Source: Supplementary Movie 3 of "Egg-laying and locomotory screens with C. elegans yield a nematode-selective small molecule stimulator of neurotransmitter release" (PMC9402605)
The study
The authors screen a library of small molecules already known to be active on worms, looking for ones that alter motor behaviour in the free-living nematode Caenorhabditis elegans, as candidate compounds against parasitic nematodes. They measure egg-laying and then survey locomotion by eye under a stereomicroscope.

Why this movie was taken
It is part of the locomotion survey. Wild-type (strain N2) worms, placed as young adults or late fourth-stage larvae according to the survey methods, are on solid agar medium with 60 µM of the compound wact-45 mixed in, and are filmed after 80 min of exposure, as the printed label says. Survey plates carry E. coli as food and 1% DMSO as solvent. It is a single greyscale transmitted-light view with no fluorescent markers. Untreated solvent-control worms are in a separate movie, not here. Scale bar 100 µm (printed as "µM"). The frame interval is not stated, there is no running clock, and many frames are duplicates.

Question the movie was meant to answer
What posture and movement do wild-type worms show after 80 min on this compound?

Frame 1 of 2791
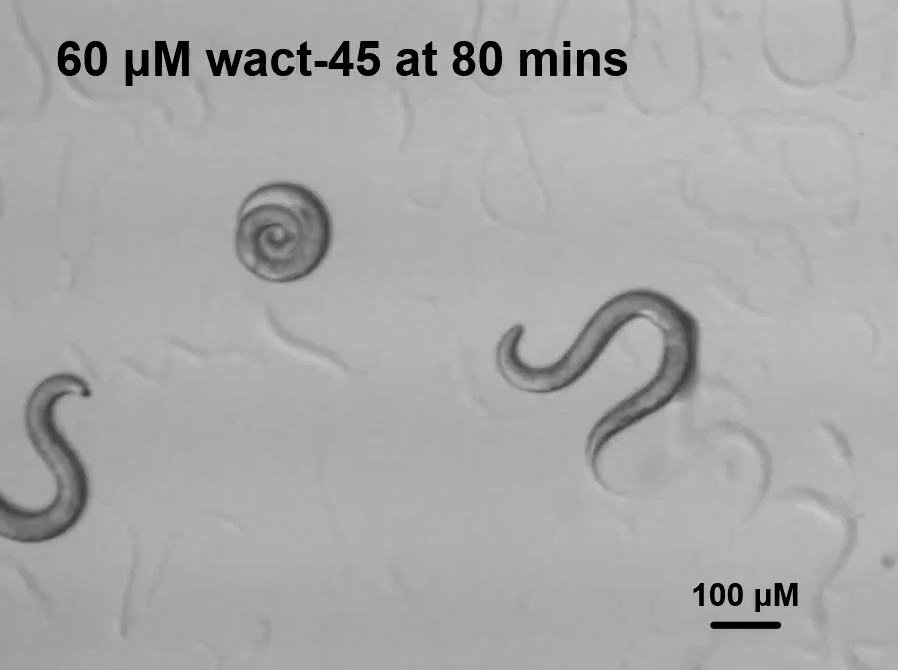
Three C. elegans share the agar, and their posture reports the state of the motor circuit. A worm crawls on its side, so its bends are dorsoventral. Known from other work, cholinergic motor neurons excite body-wall muscle on one side while also driving GABAergic neurons that relax the opposite side. Stretch feedback carries each bend along the body, and muscle works against the pressurised body and elastic cuticle to give a shallow travelling wave. The experiment asks what wact-45 does to this alternation after 80 min; the compound could act on neurons, muscle or their synapses, and posture alone cannot say which.

Already the worms depart from a normal crawling shape. One is wound into a tight flat spiral, so a same-sided bend runs along nearly its whole length, as if the alternation between sides has failed and one side dominates. Another still alternates sides, but its bends are deep, from the hooked blunt end, probably the head, to the fine, curled tail. The third, partly out of view, is also strongly curved with a hooked tip. The bodies look plump rather than shrunken, arguing against gross collapse. Curved tracks in the agar show that worms crawled here earlier, but one frame cannot show whether these are still moving.

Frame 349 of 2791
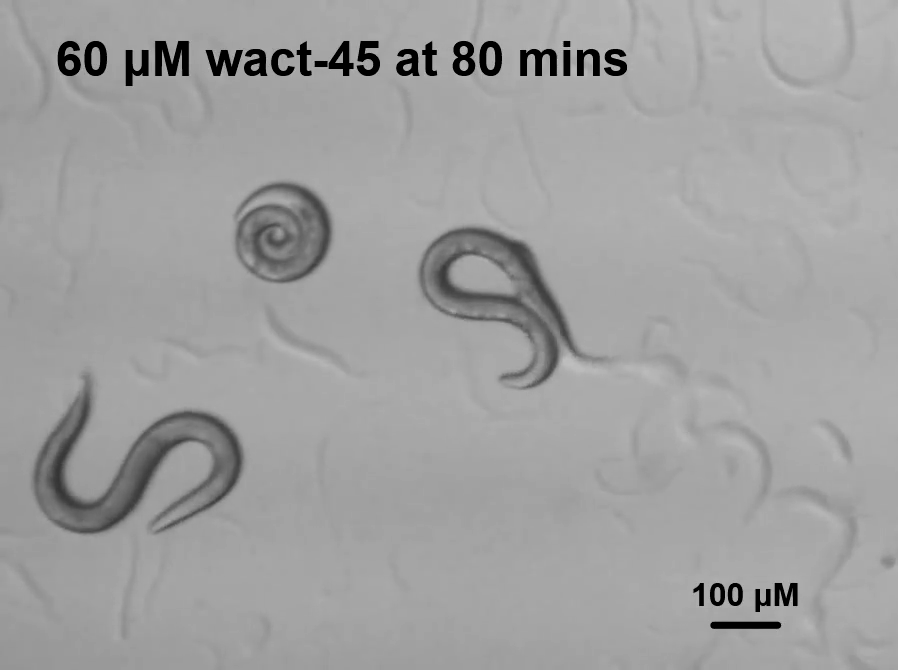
Two of the worms are still crawling forward, so after 80 min the motor circuit can still generate bends and pass them tailward; what looks altered is how far each bend goes. The worm nearest the scale bar leads with its blunt end, supporting the earlier guess that this is the head. It bends that end until it meets its own flank, then slides it past while the thin tail trails behind. The partly hidden worm does much the same, looping onto its own body before threading out into full view as a deep S.

Muscle force and head-to-tail coupling therefore persist, which argues against paralysis. Probably each bend is ended too late or driven too hard: excess acetylcholine release deepens bends in other C. elegans work, but weakened cross-inhibition or altered stretch feedback could contribute.

The spiralled worm stays wound, with only a slight gap opening at its outer tip. Its coil could be an extreme of the same overbending, but this is a guess.

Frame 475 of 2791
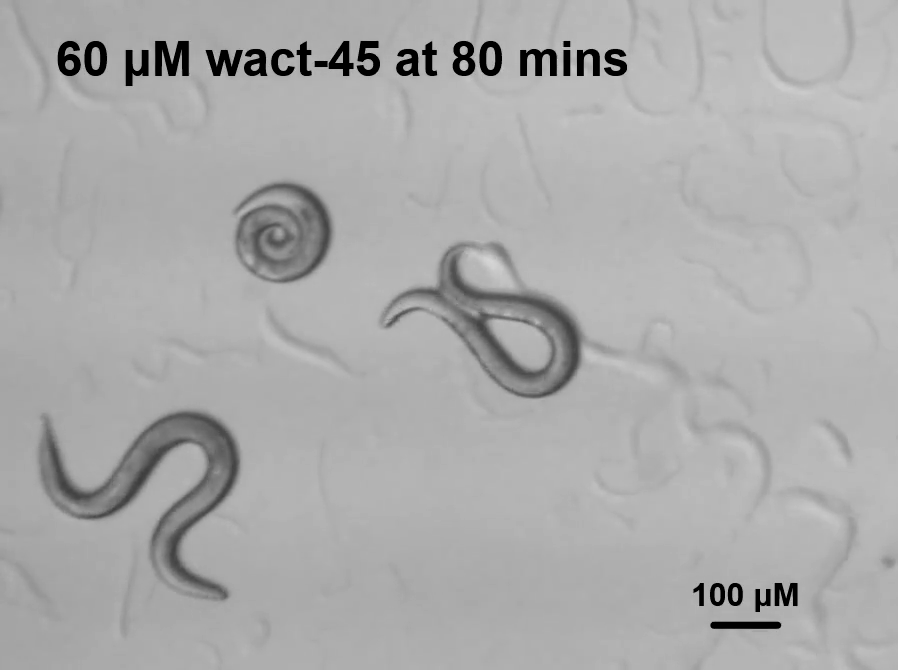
Both crawling worms keep switching bending sides, so the alternation between dorsal and ventral muscle survives; what is exaggerated is how long or how strongly one side wins before the other takes over. The looped worm's head bends past a half circle, crosses its own body, then hooks the opposite way as it emerges. Its body slides through the bends already laid down, and the tail is pulled out of its old groove and around the earlier loop, so the wave still passes tailward. Touching its own flank did not make it back up.

The deep-S worm also advances, its head starting a new bend toward the opposite side without crossing itself, so overbending varies between worms or cycles. A late side switch, probably from excess excitation or weak inhibition, would fit, but the site is unresolved.

The spiralled worm is unchanged, which fits sustained one-sided contraction, though stillness alone cannot rule out quiescence in a coiled posture.

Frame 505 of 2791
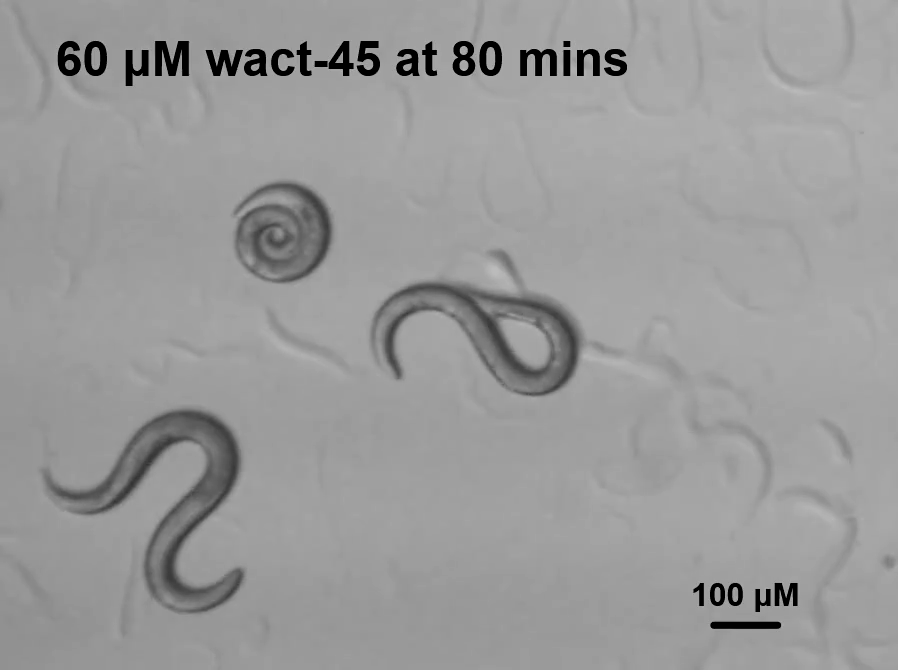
Both moving worms are deepening head bends toward the side already engaged, which supports a late or hard-to-complete side switch rather than weak muscle. In the deep-S worm, the head briefly unbends and swings outward, as if starting to switch sides. It then turns back and curls further into the same bend, ending as a hook. Neck and head muscles can therefore relax and contract again quickly, but the brief relaxation does not become a new bend. Head motor neurons such as the SMDs set deep head bends in other C. elegans work, so prolonged drive from this circuit is one possible cause, as is weak opposing inhibition.

Meanwhile its tail is drawn along the groove already laid down, so propulsion continues through the overbending. The looped worm's head tightens its opposite-side hook as its hind body slides out of the smaller loop and past the crossing, again without backing up.

The spiralled worm shows no visible change.

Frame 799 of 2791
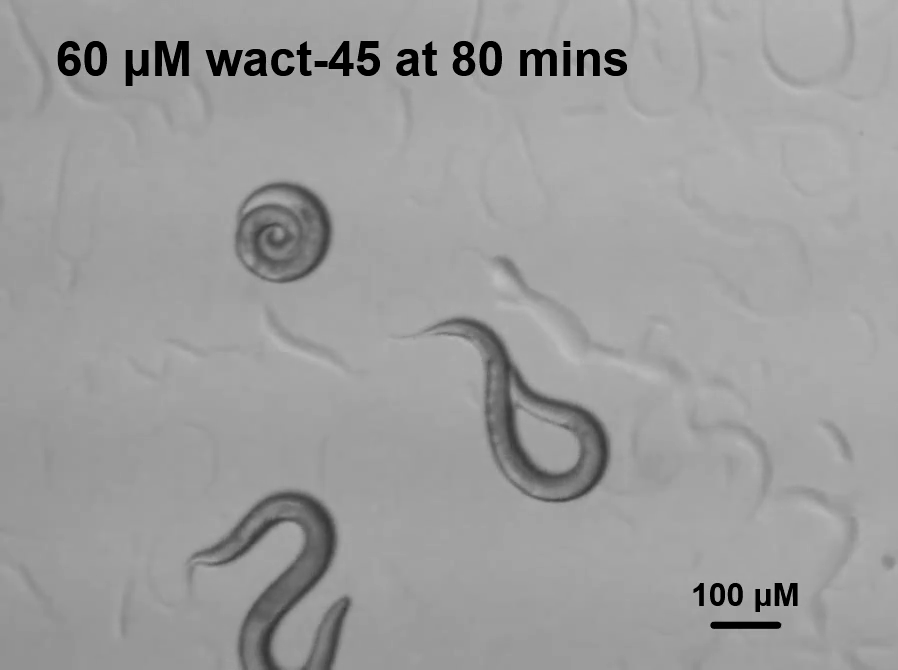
The motor circuit completes its side switches in both crawling worms, so alternation is delayed or exaggerated rather than blocked, updating the previous note's stalled switch. The deep-S worm carries its hook further, then its head flips to the opposite side and lays down nearly a half-turn, before bending back the first way. Its tail follows the groove, so each bend still travels the whole body.

The other crawler's head curls until it crosses its own body, emerges, makes a shallower opposite bend, then curls back to its flank on the same side as before. Its earlier loop lay on the other side, so overbending is not locked to dorsal or ventral muscle, and depth varies between cycles. That probably favours faulty termination of each head bend, perhaps from excess cholinergic drive or weak cross-inhibition, over permanent one-sided contraction. Weak proprioceptive feedback would also fit.

The spiralled worm remains wound, with at most its outer tip drawn in slightly.

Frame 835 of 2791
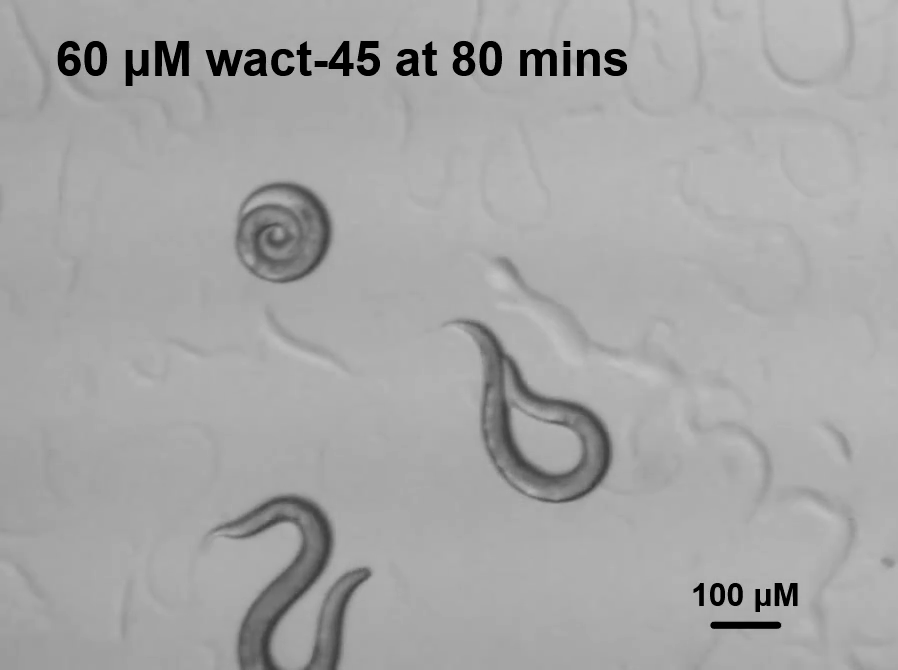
The deep-S worm ends its current head bend and starts one on the opposite side, so dorsal and ventral muscle are still trading control. Its head first advances with little curvature, then late in the interval its tip turns outward, away from its own body. The switch comes after roughly a half-turn and without contact with its flank, so self-contact is not needed to end a bend. The tail meanwhile slides forward along the standing arch, showing that propulsion continues during the switch.

The looped worm holds its head against its flank while its tail is drawn in behind it. The loop barely changes shape, so its hind body is still propelling it while the front bend persists. Its head may be sliding along or under the flank, but the overlap hides this. The contrast again suggests variable timing of bend termination, probably in head motor circuits or their feedback, rather than lost muscle power.

The spiralled worm shows no visible change.

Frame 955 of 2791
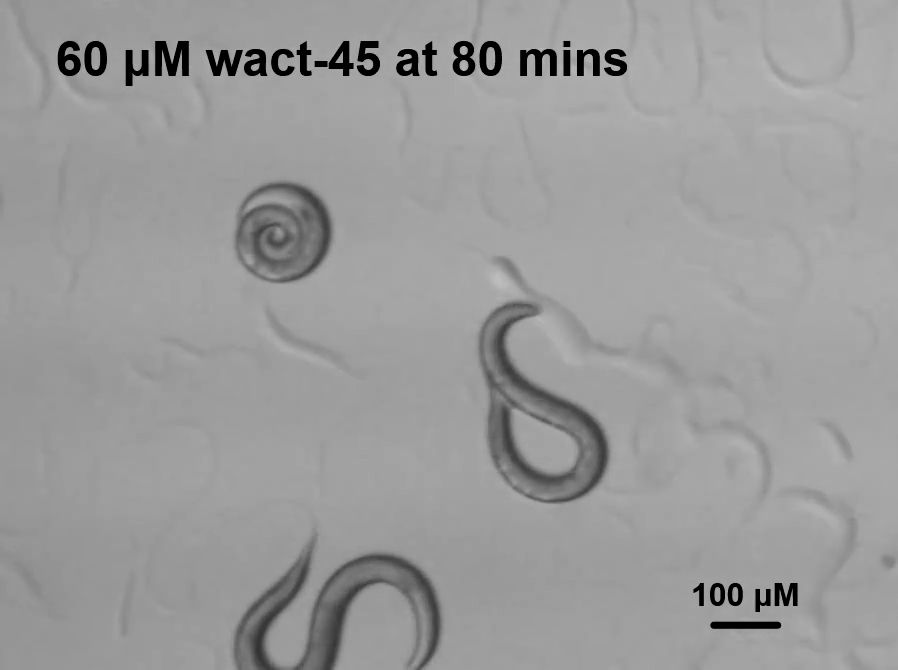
Both crawling worms have now switched bending sides, so the head circuit still hands control between dorsal and ventral muscle, but each new bend goes deep. The looped worm's head slides along its flank and past its own tail, settling the earlier doubt about whether it was advancing. Only after emerging does it hook the opposite way. Its tail is pulled into the standing loop meanwhile, so the hind body keeps propelling it, and self-contact again triggers no reversal.

The deep-S worm turns its started switch into an arch of about a half-turn. Its head then briefly straightens and swings outward before curling back to the same side. This repeats the incomplete switch seen earlier in this worm, suggesting that opposing muscle is recruited but sometimes fails to take over. Excess cholinergic drive, weak cross-inhibition or altered head proprioception could each produce that; the movie cannot separate them.

The spiralled worm remains tightly wound, with no visible attempt to uncoil.

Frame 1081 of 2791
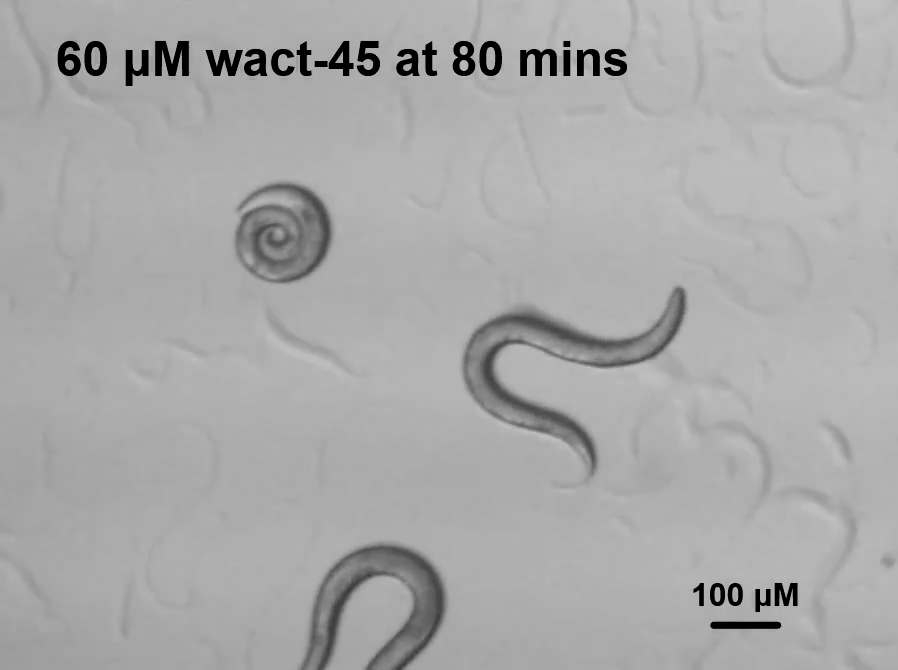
The formerly looped worm completes a clean side switch and unlooped forward crawling resumes, so its head circuit can end a bend before the head meets the flank. Its head curls to roughly a half-turn, straightens, then bends the opposite way, without the aborted switch seen in the other crawler. The old crossing clears because the worm slides through it: the loop shrinks as the tapering tail is drawn around it, and the tail then slips free along its groove. A backward-travelling wave, with friction against the agar, is therefore enough to undo self-overlap. This cycle-to-cycle variation favours unreliable bend termination, at an unresolved site, over constant maximal contraction.

The deep-S worm keeps sliding along its standing arch until its tail, like its head, is out of view, so its next switch cannot be judged.

The spiralled worm's outer tip parts slightly from the coil, probably limited residual muscle activity, while the inner turns stay wound.

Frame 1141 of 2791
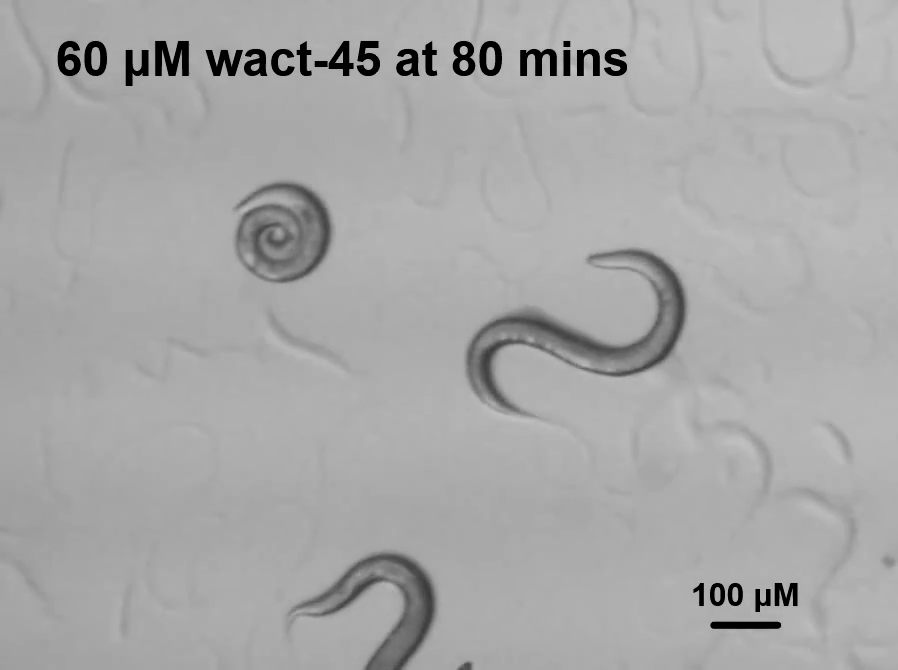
The formerly looped worm is driving its new head bend steadily deeper, so its clean side switch did not restore a shallow wave. Its head curls without pause, with no outward swing, from pointing across the body axis to pointing back over its own body, a bend of at least a half-turn that does not touch the flank. Its tail meanwhile slides along the older groove, leaving the opposite-side bend behind. Handing control to the other side therefore works in this worm, while ending the new bend in time seems to be the weaker step. Probably excitation of the winning side outlasts its usual limit, or inhibition or stretch feedback stops it late.

The deep-S worm is still moving forward: its tail is drawn into view and up toward the arch. The tail swings slightly outside the earlier path, from an active tail bend or sideways slip. A dark tip at the frame's edge may be its head returning.

The spiralled worm stays wound.

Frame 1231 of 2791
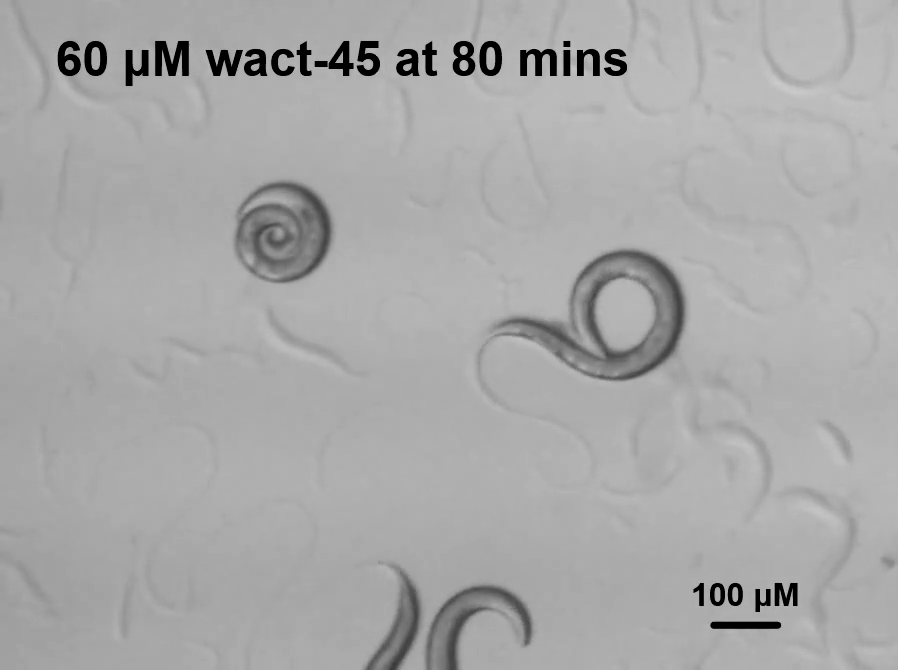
The former looped worm fails to end its new head bend in time, so one side's muscle carries the head from a half-turn into a nearly closed circle against its own flank. The curling continues without an outward swing, and after contact the loop becomes rounder while the head presses along or under the flank. The tail keeps sliding through its groove, so propulsion again outlasts the head's side switch. This loop lies on the same side as the one just cleared, with only an open bend of about a half-turn on the other side between them. Late termination may therefore favour one side of this worm for a while, although its earlier loops formed on both sides, so a fixed dorsal or ventral bias is unlikely.

The deep-S worm's head does appear to be the tip that returned. It advances beside its own tail and hooks through about a half-turn, while the tail slips over the arch and down. If both parts belong to one worm, the hidden body must turn the opposite way between them, so alternation persists with deep bends.

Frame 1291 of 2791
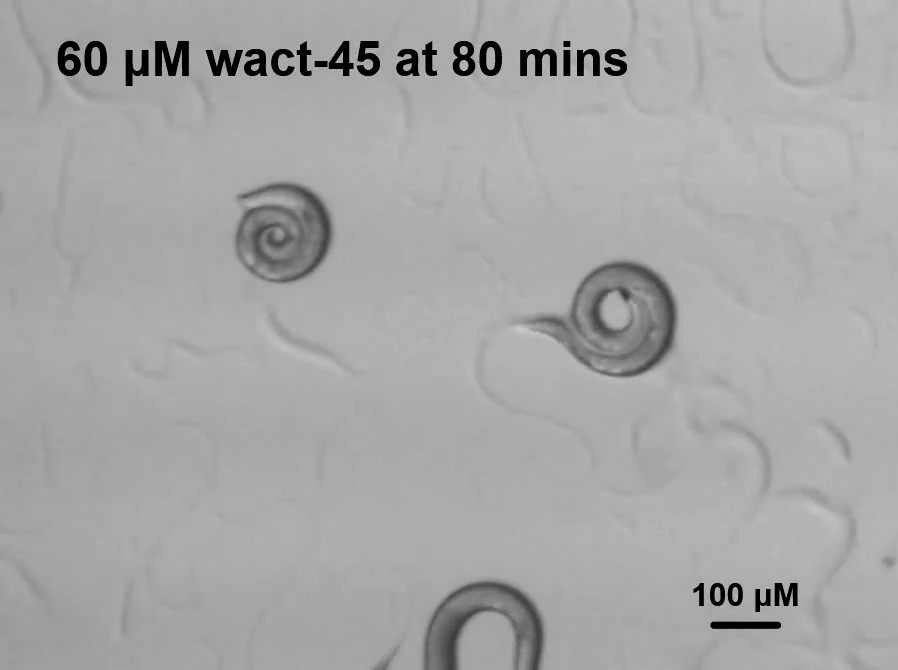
The looped worm winds itself into a spiral: one side's muscle stays dominant while forward propulsion continues, so its head is driven round the inside of its own flank. The head turns inward at contact, advances quickly, then slows as the inner turn tightens, while the outer loop shrinks and the tail is drawn in. Its flank probably acts as a guide as well as an obstacle. The head stays inside the coil, so it was not passing under the flank here as I had allowed.

This shows that late bend termination can grow into a coil resembling the spiralled worm's, strengthening the idea that both are degrees of one defect. Excess excitation, weak cross-inhibition or altered stretch feedback remain candidates.

The deep-S worm's head hook straightens and swings outward for a moment, but as the head slides out of view its front curls back to the same side. This is the incomplete switch seen twice before in this worm, so opposing muscle again seems to be recruited without taking over. The spiralled worm's outer tip abruptly lifts from the coil, so its muscles are probably not wholly locked, although the inner turns hold.

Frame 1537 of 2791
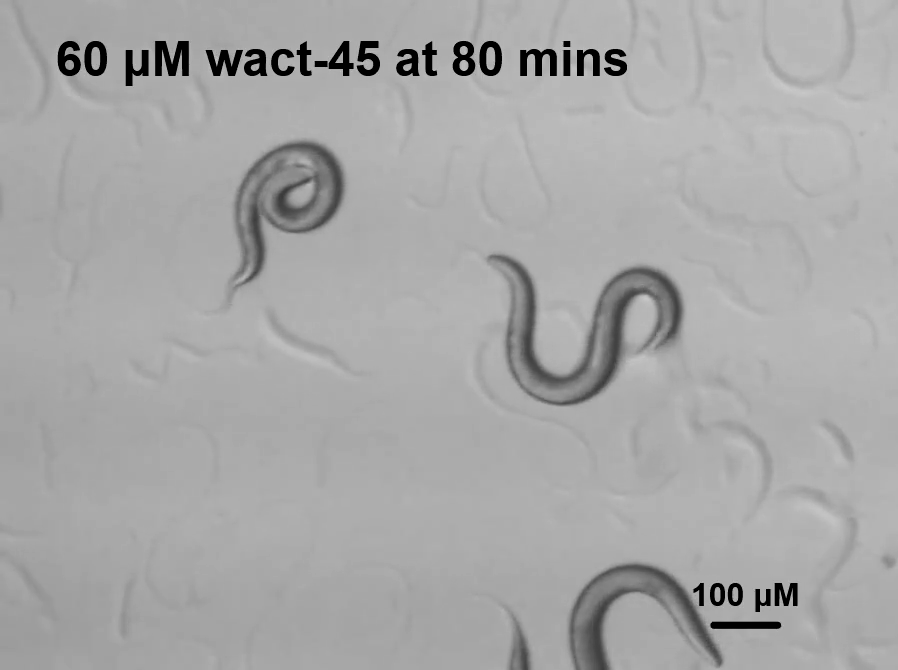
The spiralled worm switches sides and crawls out of its coil, so its long stillness was neither paralysis nor irreversible one-sided contraction, correcting my earlier suspicion. Its outer tip proves to be the head: it extends, hooks the opposite way and leads while the inner, whip-like tail opens out. The head then winds into a new coil on the other side, so either dorsal or ventral muscle can dominate. The tail swings sideways as well as trailing, perhaps because hind muscles relax abruptly.

The looped worm also escapes. Its head crosses its own flank, bends the opposite way and sweeps the inner turn open, then the tail is drawn through until the worm is a deep S. The deep-S worm, if both visible parts are still one animal, re-emerges head first and forms another deep arch as its tail follows.

All three can switch, which favours delayed, variable bend termination, from excess excitation, weak inhibition or altered feedback.

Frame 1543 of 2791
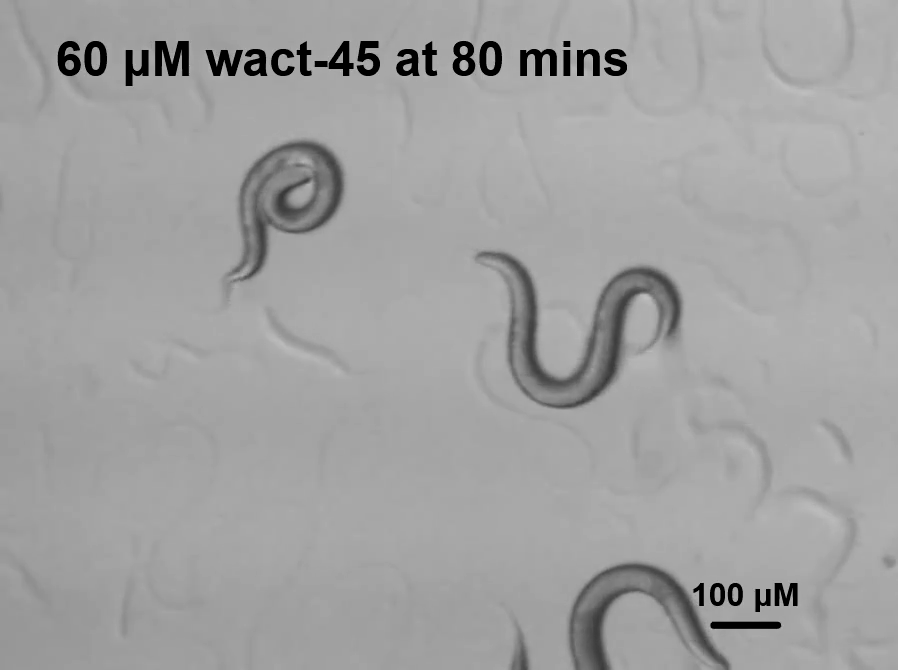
The worm between the other two is passing control to the opposite side's muscle in its head: the tip, just starting to turn away from the deep U-bend behind it, now curls further outward, clear of its own flank. The switch begins after roughly a half-turn of bend, so this cycle ends without a coil, again showing that bend depth varies within one animal. Its tail slides forward around the arch, leaving an empty groove, so the hind body keeps propelling while the head changes side. Whether this new bend will stop in time, the step that seems weakest, cannot be judged yet.

The recoiled worm's tail shifts slightly along its path while the coil holds, and the third worm's head and tail advance a little, consistent with continued forward crawling. Nothing here separates excess excitation from weak inhibition or altered feedback.

